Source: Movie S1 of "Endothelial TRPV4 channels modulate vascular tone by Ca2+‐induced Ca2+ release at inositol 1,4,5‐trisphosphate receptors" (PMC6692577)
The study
The authors image calcium in about 100 endothelial cells at a time in intact mesenteric arteries from male Sprague-Dawley rats. TRPV4 is a calcium-permeable channel in the plasma membrane. They ask how calcium signals arise when it is activated, and how this relates to control of artery width.

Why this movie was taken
It is part of the basic description of the response to GSK1016790A ("GSK"), a selective TRPV4 agonist, used at 20 nM in the paper's imaging experiments. The artery is cut open and pinned flat, and its endothelium is loaded with the calcium dye Cal-520 (brighter when calcium rises). It is perfused with saline, then with GSK; a label reads "GSK added". Single panel, widefield fluorescence. Grey shows basal calcium (dye) signal; red shows calcium activity, computed by subtracting successive frames, so it marks change rather than level. Acquired at 10 Hz; the printed clock runs from 0 to 285 s. Scale bar 20 µm according to the caption.

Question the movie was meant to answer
Does calcium activity in the endothelial cells change after GSK is added, and if so when, in which cells, and where within them?

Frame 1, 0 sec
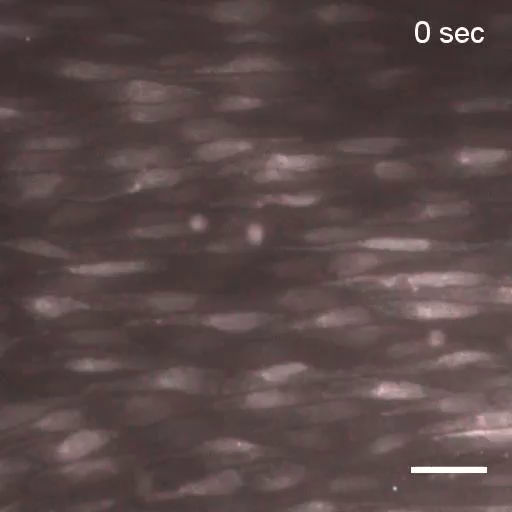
The endothelium is a single sheet of thin cells lining the artery, here laid open with its lumen-facing surface exposed. The cells are elongated along a common axis, the alignment that flow imposes along a vessel. Each cell normally keeps cytosolic calcium near 100 nM, against millimolar calcium outside and a large store in its endoplasmic reticulum. When TRPV4 opens, calcium enters down that steep gradient. In endothelium generally, such entry can stay local or trigger further release through IP3 receptors, and calcium then drives potassium channels and nitric oxide synthase to relax the underlying muscle. GSK will open TRPV4 directly, testing whether the response is local or cell-wide, and whether all cells share it.

At this moment, before GSK, the sheet appears to be at rest: the activity signal is only faint and scattered, with no cell clearly filled by it and no wave front, though a single frame cannot exclude occasional spontaneous events. Basal Cal-520 signal differs among neighbours and is strongest in spindle-shaped central regions, probably where the nucleus makes the cell thickest. Because dye loading and thickness also set brightness, brighter cells need not hold more calcium. The few small round bodies are probably loosely attached or rounded cells rather than part of the sheet.

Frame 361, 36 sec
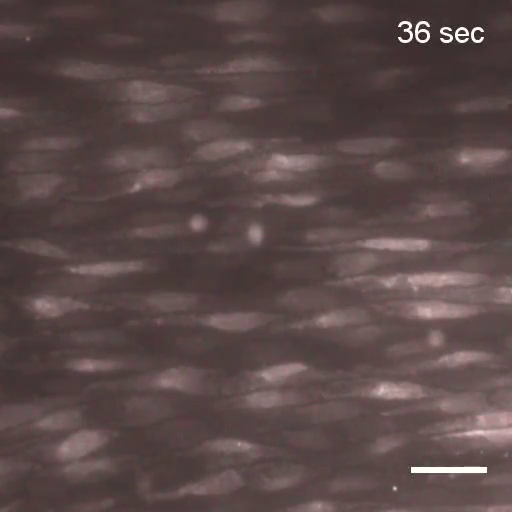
The endothelium is mostly at rest in saline, but it is not silent: over these 36 seconds two places produce brief calcium rises before any GSK. A small spot in a cell at the field's edge pulses again and again, at about 3, 8, 12, 21, 29 and 35 seconds, each pulse lasting about two seconds. A dim cell elsewhere rises once, at 14 to 15 seconds, over about 10 µm. Neither event spreads to a neighbour, and the rest of the sheet stays within background flicker. The "GSK added" label has not appeared, so this is still the baseline.

Spontaneous events of this kind are known in this tissue: in rat mesenteric endothelium about one cell in eight is active in a resting field, single sites often fire repeatedly, and the calcium comes from internal stores through IP3 receptors, since blocking TRPV channels does not reduce it (PMC6341391). These events are therefore probably IP3-receptor release rather than TRPV4 opening. The grey layer is a fixed reference picture, so it shows where the cells are but cannot report whether their basal calcium drifts. Later activity has to be judged against this low, site-specific background.

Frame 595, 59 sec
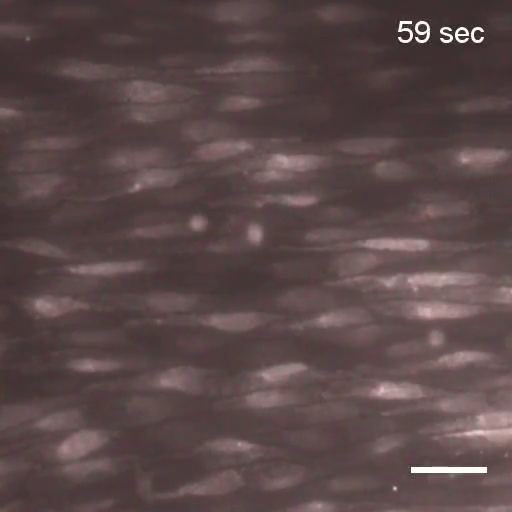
The endothelium stays in its resting pattern in saline. Between 36 and 59 seconds only the small site at the field's edge clearly pulses, at 50 and 58 seconds, each time for about two seconds and without spreading. The other cells stay within flicker. The "GSK added" label is still absent, so TRPV4 has not yet been challenged.

A full minute without a whole-cell or travelling wave shows that the sheet can hold calcium low while one site fires every four to ten seconds or so. Such a site probably sits where IP3 receptors are most easily triggered, and each pulse is cleared before the next. The absence of spreading suggests that release there stays below what is needed to recruit the rest of the cell. The fixed grey layer cannot show whether dye leaks or bleaches or whether basal calcium creeps upward, but the activity signal shows no mounting number of events, so opening and pinning the artery is not driving growing activity. A later rise in the number, size or spread of events could then be attributed to the agonist more confidently.

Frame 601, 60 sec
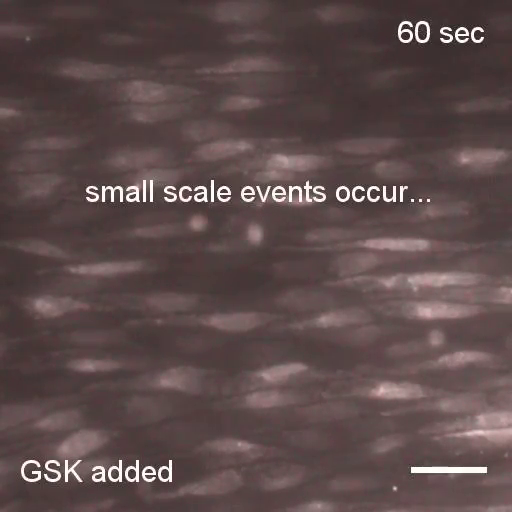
The endothelium has not visibly responded yet: the "GSK added" label appears at 60 seconds, but no cell shows a calcium rise or local activity beyond the earlier flicker, and the spontaneously pulsing site at the field's edge is between pulses. This is expected, because GSK must first wash into the bath at 20 nM, reach the cells and bind TRPV4. The label therefore probably marks the switch of perfusate rather than the moment the channels open, and any delay that follows will include delivery time as well as the cells' own response time.

The authors' caption announces "small scale events", but none can be identified in this frame, and the text hides some cells. In other work on endothelium, calcium entering through single TRPV4 channels or small clusters produces brief, confined signals called sparklets. If GSK evokes such events here, they should occupy small parts of cells without spreading. Since spontaneous store release already looks local in this sheet, size alone will not tell the two apart; an increase in the number of active sites will be the better sign.

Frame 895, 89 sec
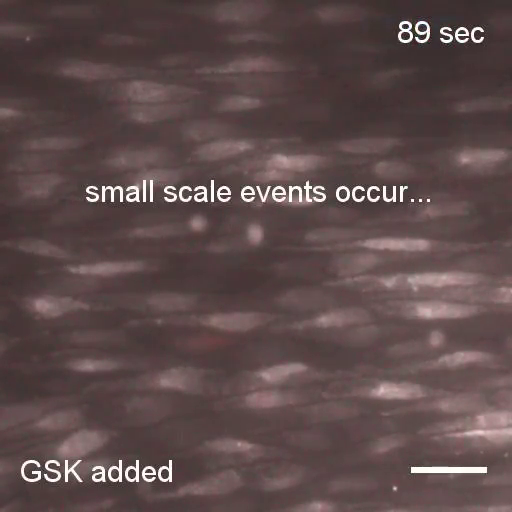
The endothelium has begun to show activity at new places, but still as isolated events. The strongest so far comes at 86 to 88 seconds, when a cell partly hidden by the clock rises over much of its visible length, at least 20 µm, and is over by 89. As it ends, a dim cell far across the sheet starts a weaker rise confined to about 12 µm; its neighbours remain quiet. Two other events belong to sites that were active before GSK: the edge site pulses at 65 seconds, and the dim cell that rose at 15 seconds fires again at 78.

GSK has probably begun to reach the cells and open TRPV4 in a few of them. Differences in channel number or local drug arrival could explain why these cells act first, and the dim cell shows that a high basal signal is not required. Both new events are larger than the few micrometres typical of sparklets in other work, so calcium may already have diffused from its entry site or recruited IP3 receptors. With so few events, and with spontaneous sites still firing, chance activity remains possible. No spread to adjacent cells is visible.

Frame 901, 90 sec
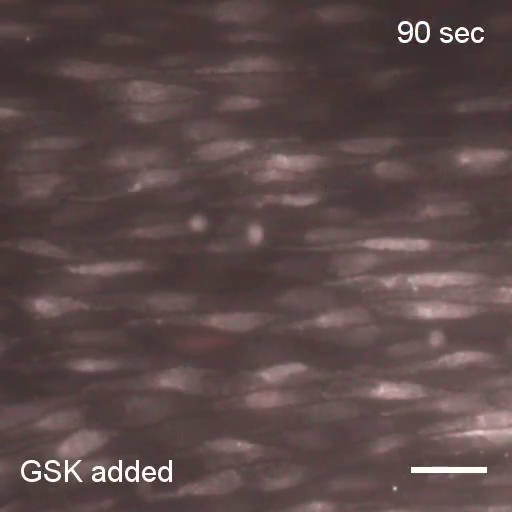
The dim cell is still active a second later, and its calcium signal has not travelled. The patch keeps nearly the same place and length, about 12 µm, with no clear front moving along the cell or into its neighbours. Because the activity signal marks change, calcium there was probably still rising over this second, unless the processing prolongs the signal. That favours slow, continuing entry or release over a single brief channel opening, and a regenerative wave would probably have moved on by now. The stronger cell of 87 seconds, by contrast, is already quiet, so its rise was both larger and briefer.

A confined event is not certain, because the patch is about the size of its neighbours' thick central regions, so a weak rise throughout the cell could look local where the cell is thin.

A second cell, a few cell widths away, shows a faint new tint of activity over its central region. If it lasts, GSK is probably recruiting cells independently, since the cells between them stay quiet. Most of the sheet, including cells the caption had hidden, remains at baseline.

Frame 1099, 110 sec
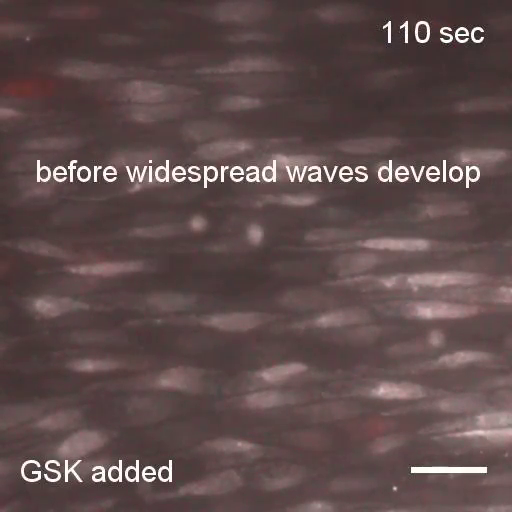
The endothelium is becoming more active, but it still responds as scattered, mostly brief events rather than as a coordinated sheet. At 97 to 98 seconds the dim cell that was already active before GSK fires again, and by 110 seconds new patches involve a cell at the field's edge and a few distant ones, with most cells quiet between them.

The strongest event shows repeated signalling at one site and the first visible spread. A patch at one end of a bright cell, or in a dim cell abutting it, rises weakly at 97 seconds, falls by 99, then surges at 103 over about 20 µm. By 104 activity reaches into the bright cell, and at 105 to 107 it appears beyond that cell's far end, at the field's edge, about 25 µm on, while calcium at the site is falling. That is roughly 8 µm per second if it is one wave, too far for simple diffusion in that time, so TRPV4 entry is probably recruiting IP3 receptors along the way; a separate event at the edge is possible because the signal weakens in between. Recovery to near baseline by 110 shows that pumps still clear calcium.

The second cell's tint at 90 seconds did not last, so it is weak evidence of recruitment. The caption's "widespread waves" are not yet visible.

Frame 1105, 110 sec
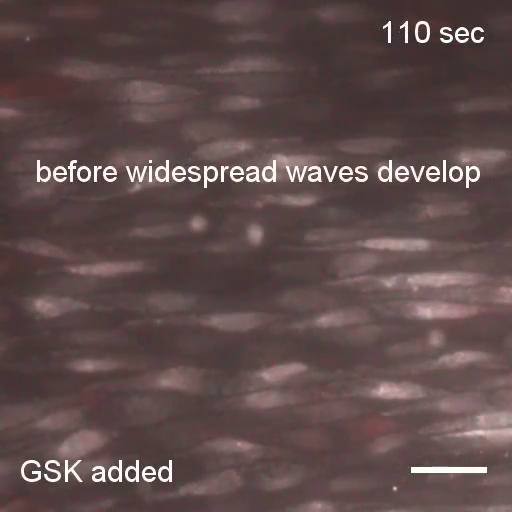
In under a second, the calcium rise in the cell at the field's edge has slowed where it was strongest and extended along the cell. Its activity signal, a compact patch of about 14 µm, is now weaker but reaches roughly 19 µm inward along the cell's long axis, with the strongest remnant at the very edge. Because this signal marks change, the first region is probably levelling off while calcium begins to rise further along.

A few micrometres in this time could be simple diffusion of calcium that entered through TRPV4, or the start of a wave renewed by IP3 receptors. The weakening favours diffusion slightly, but the cell continues out of view, so the origin is unknown. No neighbour is clearly recruited.

A distant patch stays active at nearly the same place and size, showing that a confined rise and a spreading one can coexist in the same sheet. Elsewhere activity stays near flicker, so the response is still made of separate events.

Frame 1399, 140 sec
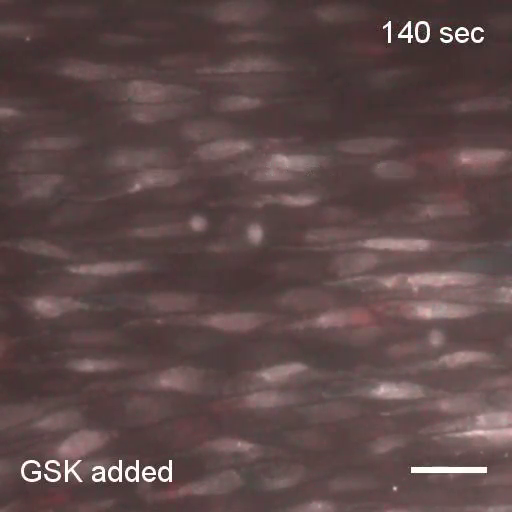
By 140 seconds the endothelium is signalling more strongly, and calcium now appears to pass between neighbours. The repeating site fires at 113 seconds and again at 118 to 119; within about a second activity moves from it into a bright cell lying alongside, which is active over about 19 µm by 120 while calcium at the site is already falling. The bright cell falls in turn by 122 to 123. The two places are about 12 µm apart, so the signal moved at several micrometres per second. TRPV4 entry is probably now triggering IP3-receptor release that can recruit an adjoining cell, although overlapping cells or separate triggering could look similar. A slender cell farther away is active along at least 20 µm at 118 to 121, with no link to this pair.

A dim cell at the field's edge surges at 135 to 136 and is falling by 138. The repeating site is active again at about 136 and 139 to 140, now nearer the cell on its other side. Its return five times in under 45 seconds favours a preferred initiation site rather than random openings.

The caption has cleared, yet 140 seconds shows only weak, scattered activity, with no sheet-wide wave.

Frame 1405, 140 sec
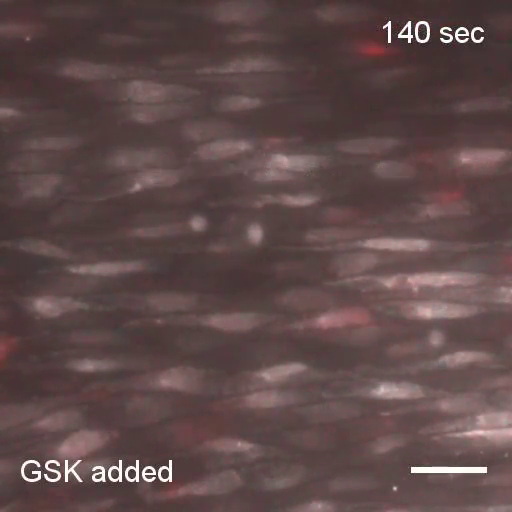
Within a second, calcium rises have strengthened in several separate endothelial cells, so the weak activity at 140 seconds was partly the start of larger events. A dim distant cell turns from faint to strongly active over about 9 µm; this is the cell that already fired spontaneously before GSK, so the agonist may be raising the rate of an existing site. A patch of about 8 µm beside another cell and a cell at the field's edge also intensify.

The clearest spread starts at the repeating site, but this time it runs away from the bright cell it reached at 103 seconds. Activity leaves the gap between the cells and now occupies about 14 µm of the body of the neighbour on the opposite side, having advanced roughly 5 µm. One site can thus feed cells on different sides on different occasions. TRPV4 entry may be recruiting IP3 receptors as the rise advances, but diffusion could also cover this distance, and whether the signal crossed a cell boundary is unclear.

The near-simultaneous onsets, with quiet cells between, suggest independent triggering under a shared GSK stimulus rather than one wave passing through the sheet.

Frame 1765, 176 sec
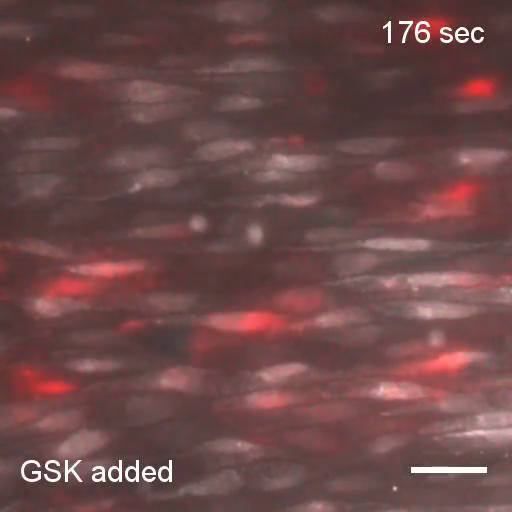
The endothelium has moved from scattered firing to many cells active at once, nearly two minutes after the label appeared, and waves now run along and between cells. At 143 to 145 seconds one cell gives a rise over at least 20 µm, the largest since the label. As its body falls at 146, activity works back across it from one end at about 3 µm per second, and the cell surges again at 152 before quieting by 158. Another fires weakly at 158, quiets, then surges at 176.

At 164 the sheet is still mostly weakly active. From 170 to 174 two waves start in separate strong cells, each shifting about 25 to 30 µm in three to four seconds, into what look like adjoining cells, while calcium in the first cells is falling by 173. A signal that stays strong over this distance, with recovery behind it, favours renewed IP3-receptor release over diffusion, with sustained TRPV4 entry probably bringing cells to threshold. Borders are unresolved, and a neighbour near its own threshold could have fired separately.

By 176 at least seven cells have clear rises, some along about 20 µm of their bodies. Distant cells fire together with quiet cells between, and no single front crosses the sheet.

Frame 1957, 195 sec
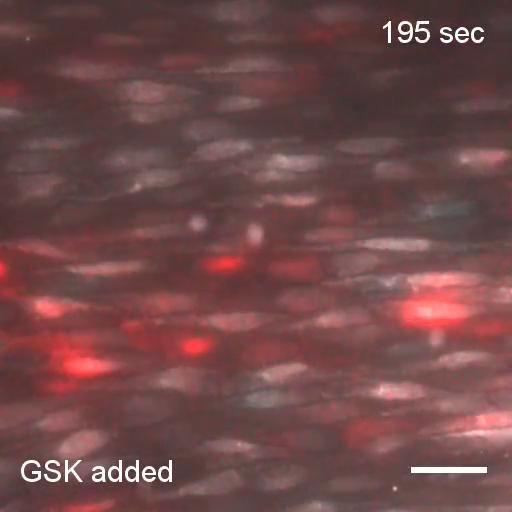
The endothelium now fires large, repeated rises, and activity stays high while the cells take turns. Many cells active at 176 seconds are quiet by 183, but others have replaced them; activity dips at 188 to 189, then climbs to its highest level so far at 195. Two cells show repeats: one, active at 176, surges again at 192 and quiets by 195 as an adjoining cell rises, while a bright cell active at one end at 179 is almost wholly active, over about 19 µm, at 195. One local site may thus have reached the whole cell.

One dim cell shows how a rise moves through a cell. It lights at 183 seconds, fills about 20 µm by 184 to 185, then hollows out from the side where it began, leaving at 186 a crescent of rising calcium about 15 µm across that fades by 187 with calcium falling behind it. Because the signal marks change, this is an advancing front followed by clearance, which favours IP3-receptor release propagating after TRPV4 entry. A cell nearby was already active from 181, but a gap lay between them, so hand-over is uncertain. Cells in one part of the sheet stay mostly weak, perhaps from fewer channels. No front crosses the sheet.

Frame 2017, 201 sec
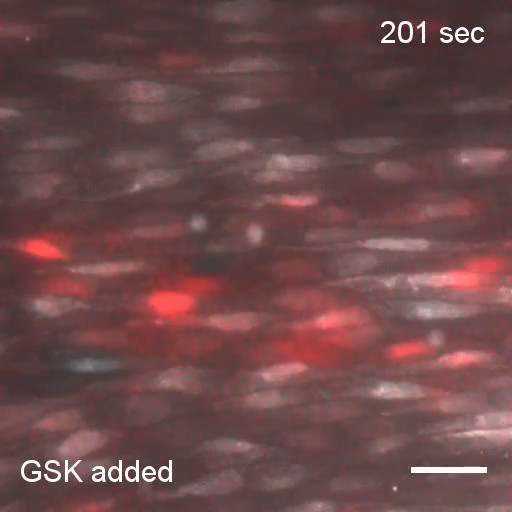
Calcium activity again appears to pass between adjoining endothelial cells, in one of the clearer cases. One dim cell's rise peaks around 196 to 197 seconds. At 198 activity bridges toward its neighbour, which is strongly active by 199, and by 200 calcium in the first cell is falling. The centres lie roughly 18 µm apart, so the signal moved at several micrometres per second. That pace suits IP3-receptor release renewed from cell to cell, probably with IP3 or calcium crossing gap junctions. Thin cell margins are unresolved, however, and a spot on the neighbour's other side revived at 198, so the trigger may have come from there or from both sides.

Recovery remains quick: the bright cell nearly filled at 195 is fading by 196 and quiet by 198. A slender cell surges by 200 without a visible approaching front, so independent firing continues. By 201 a diffuse patch spans several adjoining cells, while most distant cells stay weak. Short-range spread thus seems to link small groups, but not the whole sheet.

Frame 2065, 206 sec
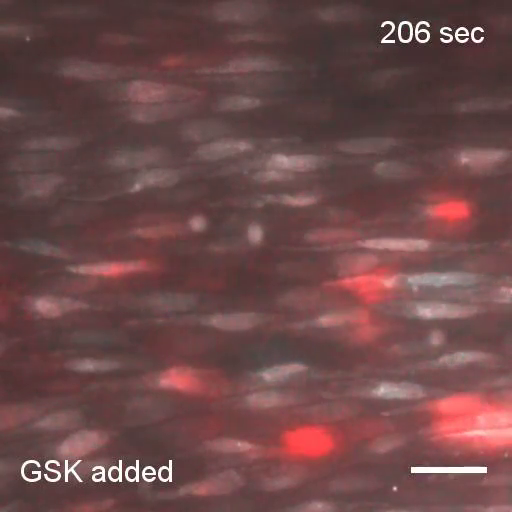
A calcium wave now visibly travels along an endothelial cell. In a bright, slender cell, activity starts at one end at 201 seconds, fills much of the body by 202 to 203, then retreats from that end while advancing toward the other. By 206 the active zone has shifted roughly 25 µm, about 5 µm per second, and calcium behind it is no longer rising. Strong activity with recovery in its wake favours successive IP3-receptor release over diffusion, with TRPV4 entry probably the trigger. The final patch may lie partly in an adjoining cell.

The diffuse patch at 201 resolves into separate cells: one dim cell peaks at 202 to 203 and is falling by 205, while a neighbour stays active until about 205. Elsewhere, one cell climbs gradually from a faint rise at 203 to strong activity at 206, and a group at the field's edge ignites from 205. Distant cells remain weak, so the waves stay limited to a few cells.

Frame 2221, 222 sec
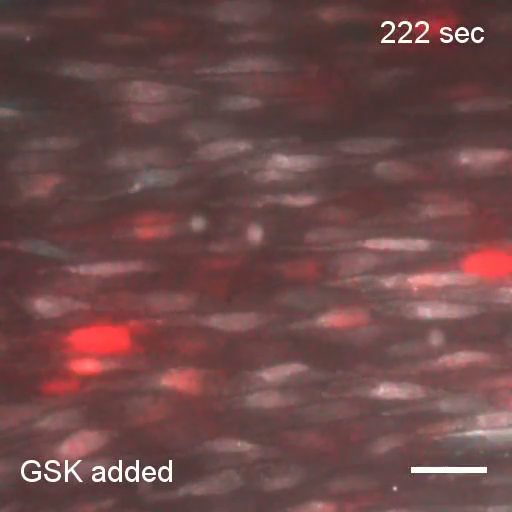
The endothelium passes through a lull and then fires again, with several of the same cells taking part. Most cells strong at 206 seconds are quiet or falling by 209, activity stays sparse to 214, then it returns. The group at the field's edge reignites by 217, is active about 10 µm farther inward at 219, and is falling by 222, close to the earlier wave speed. Another cell active at 206 is strong again at 219. These gaps of roughly 11 to 13 seconds probably reflect store refilling and IP3-receptor recovery while GSK keeps TRPV4 available to open, although intermittent channel opening could also produce them.

A wave now spreads both ways from one place. Activity begins at 216 in the dim space between two bright cell bodies, extends into one by 218 and into the other by 219, then reaches a third, dim cell, which is strongly active over about 16 µm by 222. The branch toward that dim cell advances about 4 to 5 µm per second without a break, so a single focus feeding several cells is more likely than separate triggering, though the borders themselves are not resolved. Two strong rises, at 211 and 217, in the region I called mostly weak show that cells there can respond, only less often.

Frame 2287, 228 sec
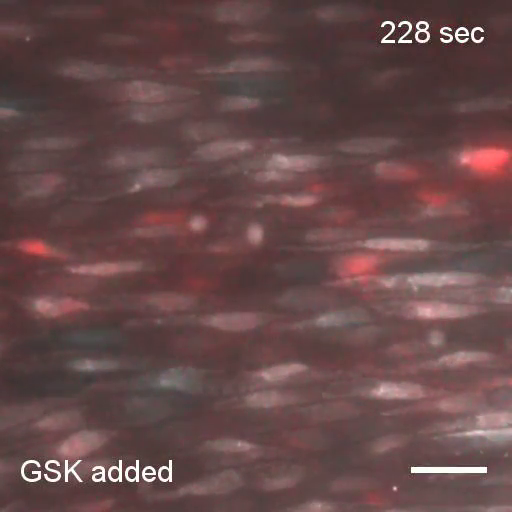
The endothelium is now clearly carrying calcium waves, several running at once. In the dim cell strongly active at 222 seconds, activity shifts toward one end and by 225 is a crescent about 18 µm away, roughly 6 µm per second, while calcium in the body falls. It fades by 226 to 227. From the cell at the field's edge, a patch moves inward about 34 µm between 223 and 228, reaching what looks like an adjoining dim cell, though the boundary is unresolved. That distance, at steady speed, is hard for diffusion and favours renewed IP3-receptor release, with TRPV4 entry probably the trigger. A wave also crosses the quieter region from 223 to 226.

I should qualify my earlier sizes: a 15 to 20 µm patch may be one moment of a wave, not the event's full extent.

All three waves run the same way, but too few to infer a rule. A slender cell ignites by 225 and another by 228, without a visible front reaching either.

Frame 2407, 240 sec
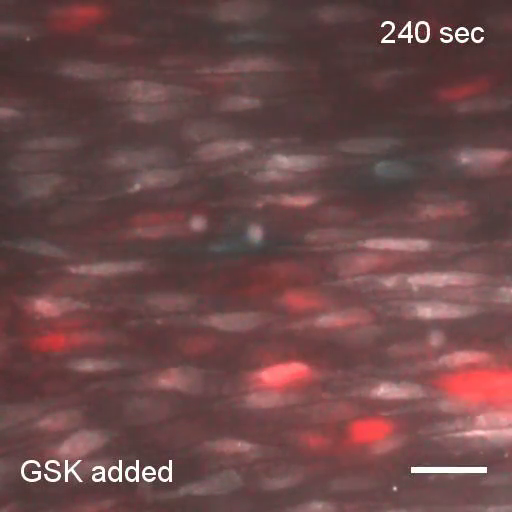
The endothelium keeps firing in turns: the group active around 230 seconds recovers, activity thins by 238, and by 240 mostly different cells are strong. The largest event starts in a cell at the field's edge, strong from 228 to 231; a cell centred about 28 µm farther in follows, rising first at the near end, filling by 232 and quiet by 234. Weaker activity bridges the two, so a hand-over is likely but not certain. Calcium in the second cell then appears to keep falling to 240, so clearance outlasts the rise. Such slow recovery, with spent receptors or stores, could explain the turn-taking, though intermittent TRPV4 opening could too.

Waves do not share a direction, so the common heading at 228 seconds was not a rule. Beside a round body, activity advances about 14 µm between 231 and 235, while in the quieter region a patch travels about 20 µm the opposite way from 236 to 240, both near 4 to 6 µm per second, favouring renewed IP3-receptor release.

At 240 a dim edge cell is active over at least 20 µm, after only a trace at the field's edge two seconds earlier, so its wave may have come from outside. A bright cell ignites without a visible approaching front.

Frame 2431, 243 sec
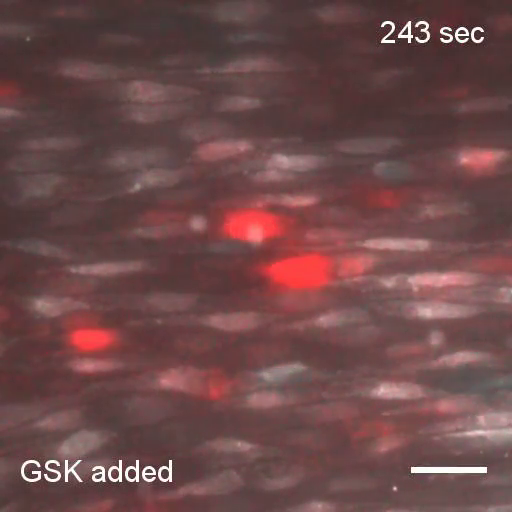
The endothelial cells hand over activity again, and waves now run opposite ways at once. In a dim cell near one field edge, the active patch moves steadily about 11 µm along the cell in three seconds. The bright cell that ignited at 240 seconds sends activity about 18 µm the other way, ending beside or within an adjoining cell, while its own body is falling by 243. These speeds, roughly 4 to 6 µm per second, fit the earlier waves and favour IP3-receptor release renewed along the cell.

Two central cells ignite almost together. One builds from a weak, diffuse rise at 240 to a compact focus, then fills about 17 µm by 243. The other, by a round body, starts at one end under half a second after that focus appears, some 12 µm away. That is too fast for a 5 µm per second wave, so separate TRPV4-driven triggering is more likely than spread. The edge cell strong at 240 has already recovered.

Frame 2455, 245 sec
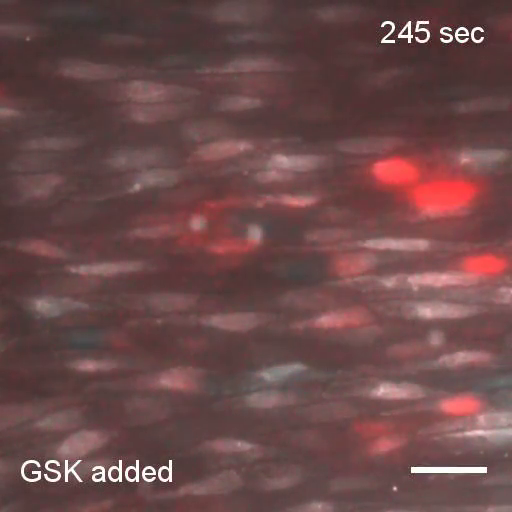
Calcium waves now die out in some cells as a new one starts, and this one probably feeds two neighbours. A weak focus in a dim cell at 243 seconds extends along the cell, its activity centre shifting about 15 µm by 245. The adjoining cell brightens within about a second and is strong by 245, although its calcium appeared to be falling at 243. A short-range hand-over through gap junctions would fit, but the focus may lie where the cells overlap, and separate TRPV4-driven triggering remains possible.

The two central cells recover quickly: the larger one's activity shrinks toward an abutting cell, which stays only weakly active, so a strong rise need not ignite a neighbour. By the round body, activity moves about 9 µm away as a broken rim, with falling calcium behind it. That favours an advancing front of IP3-receptor release followed by clearance. Two more cells near the field's edge ignite without a visible approaching front.

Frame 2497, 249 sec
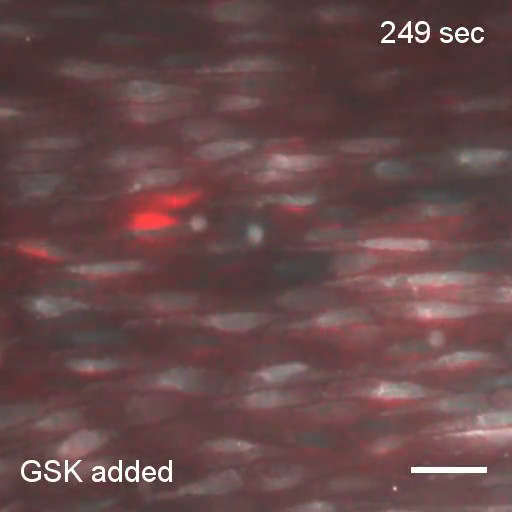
The wave beside the round body has kept travelling and now sets two slender zones firing side by side, while the neighbouring pair that fired together at 245 seconds recovers. Activity in the broken rim moves past the body by 247 seconds, then strengthens into two adjacent strips, the larger about 13 µm long. Its centre has shifted roughly 15 µm in under four seconds, close to earlier wave speeds. Getting stronger as it advances argues against simple diffusion and supports renewed IP3-receptor release. The strips are probably two adjoining cells, so a hand-over is plausible, but their border is not resolved.

In the larger cell of the pair, activity holds to 246, then collapses within a second to a remnant about 7 µm further along; its partner fades more gradually, and both appear to be falling by 249. A slender cell 30 µm from the wave strengthens by 249 with no front reaching it, suggesting separate TRPV4-driven triggering. The faint rims on many cells at 249 probably reflect slight tissue movement rather than a shared calcium rise.

